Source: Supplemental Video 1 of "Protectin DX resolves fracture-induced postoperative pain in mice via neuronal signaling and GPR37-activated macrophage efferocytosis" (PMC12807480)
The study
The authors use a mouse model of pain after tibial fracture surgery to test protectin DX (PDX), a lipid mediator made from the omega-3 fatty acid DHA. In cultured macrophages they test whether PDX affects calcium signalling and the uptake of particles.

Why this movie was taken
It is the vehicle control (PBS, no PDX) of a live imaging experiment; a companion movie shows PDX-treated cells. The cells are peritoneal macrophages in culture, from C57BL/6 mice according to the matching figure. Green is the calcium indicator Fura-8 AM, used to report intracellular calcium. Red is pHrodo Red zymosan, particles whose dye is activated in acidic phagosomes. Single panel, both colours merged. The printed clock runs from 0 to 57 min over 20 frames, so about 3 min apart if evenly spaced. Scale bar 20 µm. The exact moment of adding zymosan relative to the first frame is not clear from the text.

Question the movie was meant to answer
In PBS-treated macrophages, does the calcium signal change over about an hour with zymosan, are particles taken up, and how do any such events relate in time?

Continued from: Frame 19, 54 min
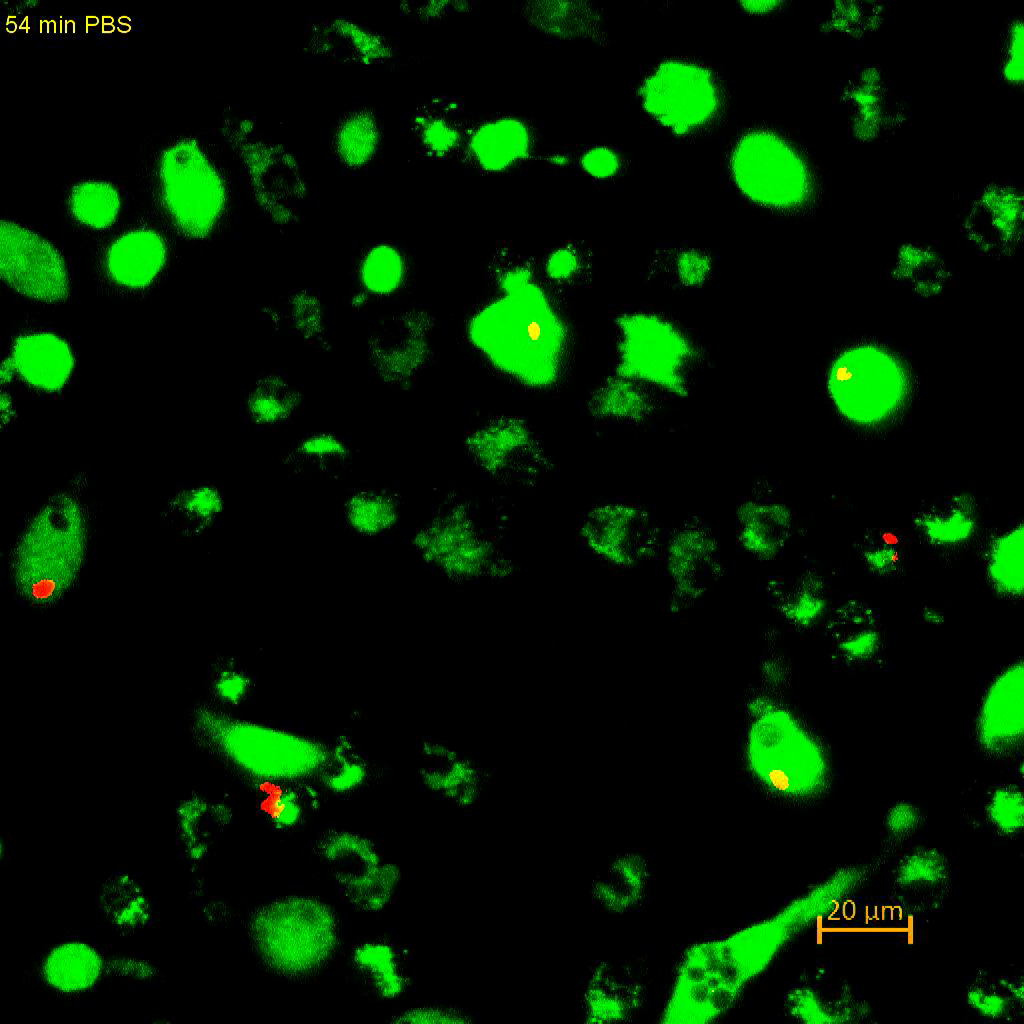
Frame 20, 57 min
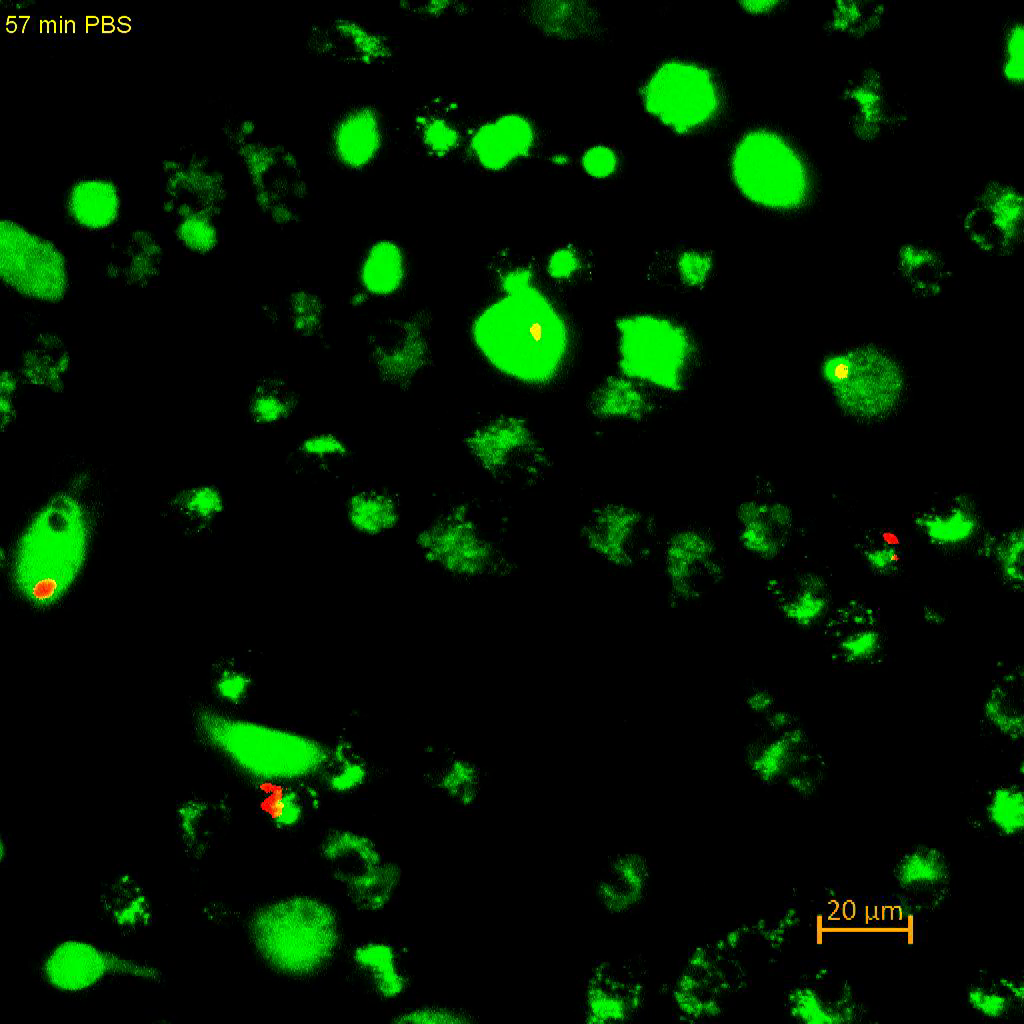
Rupture now reaches the phagocytes themselves: eight more macrophages lose cytosolic Fura-8 in 3 min, including two of the four intact pHrodo-positive cells. The round one, which had been swelling, becomes a dim, nearly full-sized ghost but keeps its pHrodo spot inside a bright marginal bud. A Fura-8-bright collar surrounded this cargo early in the movie, before the cytosol grew bright enough to hide it, so the bud is more likely dye-rich organelles clustered at the phagosome than a newly resealed pocket of cytoplasm. The lower-right one collapses to a clumped remnant and its pHrodo disappears, so its phagosome probably lost acidity or its particle left the focal plane. Phagosomes therefore do not survive cell rupture equally. The elongated macrophage full of dark compartments is reduced to puncta; apart from tiny pHrodo specks that did not last, its compartments never lit.

The left-hand phagocyte brightens strongly long after its cargo first acidified, suggesting a late calcium rise, while the central one rounds up further.

Over the hour, a few particles acidify early, whereas rising Fura-8 and lysis spread largely independently of them. Without a zymosan-free control, zymosan, dye loading and phototoxicity remain possible causes.

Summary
Macrophages engulf zymosan by wrapping it in membrane, then acidify the phagosome, which lights pHrodo; Fura-8 reports calcium, though here also dye loading. A few cells already hold pHrodo-bright particles at 0 min. By 18 min, Fura-8 has risen in nearly all cells, fastest in two large round ones, and many contain dark compartments. Three particles then show clear, progressive acidification: pHrodo first appears in the left-hand cell by 6 min, the lower-right cell by 9 and the large central cell by 21, each reaching about 3 to 5 µm. The central cell's dark compartment was visible from about 6 min, roughly 15 min before it lit. No lasting new spot follows.

From about 30 min, Fura-8 climbs further, abruptly in many cells, with brief falls and rebounds that suggest real calcium changes in some. Macrophages then lose diffuse Fura-8 and leave puncta: isolated cases by 9 and 27 min, seven from 30 to 36, and about forty more by 57. Brightening often comes first, consistent with calcium overload and then membrane rupture. At 57 min, a minority remain intact and most of these are very bright, including two pHrodo-positive phagocytes.

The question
The movie answers partly. Fura-8 clearly rises across PBS-treated macrophages (0, 18, 36 and 48 min), but how much is calcium is uncertain because intensity mixes with dye trapping, focus and saturation. Uptake is supported: pHrodo particles lie within cell outlines, and the central cell's compartment acidifies between 18 and 21 min. Timing is only loosely linked. The central cell brightens about eightfold by 9 min, plateaus, then brightens again as pHrodo appears; the left and lower-right cells start acidifying while dim; the left one brightens strongly only late (48 to 57 min); and many cells brighten without visible pHrodo. An early calcium rise may therefore precede acidification in one cell but is not general. Uptake before 0 min, unlit particles and 3 min sampling could hide a brief calcium signal at engulfment. The companion PDX movie begins with many bright cells and pHrodo spots, and some of its macrophages also collapse to puncta, so lysis is not confined to PBS. Its field and background differ too much for a direct brightness comparison.

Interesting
1. Macrophages apparently lyse in large numbers, often after a Fura-8 rise, with dye loss preceding collapse in the clearest cases. Dye loss is clear; rupture is likely; its cause is unknown. Propidium iodide, LDH release, calcium chelation and gasdermin D or NINJ1 loss would test the mechanism; zymosan-free and low-light controls would test phototoxicity.

2. Many dark compartments never light before their cell dies, and small pHrodo specks in three vacuole-bearing cells fade while the cells are intact, one by 24 min before its Fura-8 saturates. They could be stalled or failing phagosomes, macropinosomes or swollen vacuoles (moderate confidence that they are real compartments, low on identity). Zymosan carrying a second, pH-insensitive dye, plus fluorescent dextran, would separate these.

3. Acidic cargo has different fates after rupture. pHrodo area nearly doubles in one clumped remnant (33 to 57 min), shrinks by about 40% from its peak in the spindle's remnant, stays in one ghost's bright bud, and disappears from the lower-right cell by 57 min. Some phagosomes may stay sealed while others leak (moderate confidence), though focus, spreading or particle loss could mimic this. Z-stacks, galectin-3 recruitment and bafilomycin or ammonium chloride could test it.

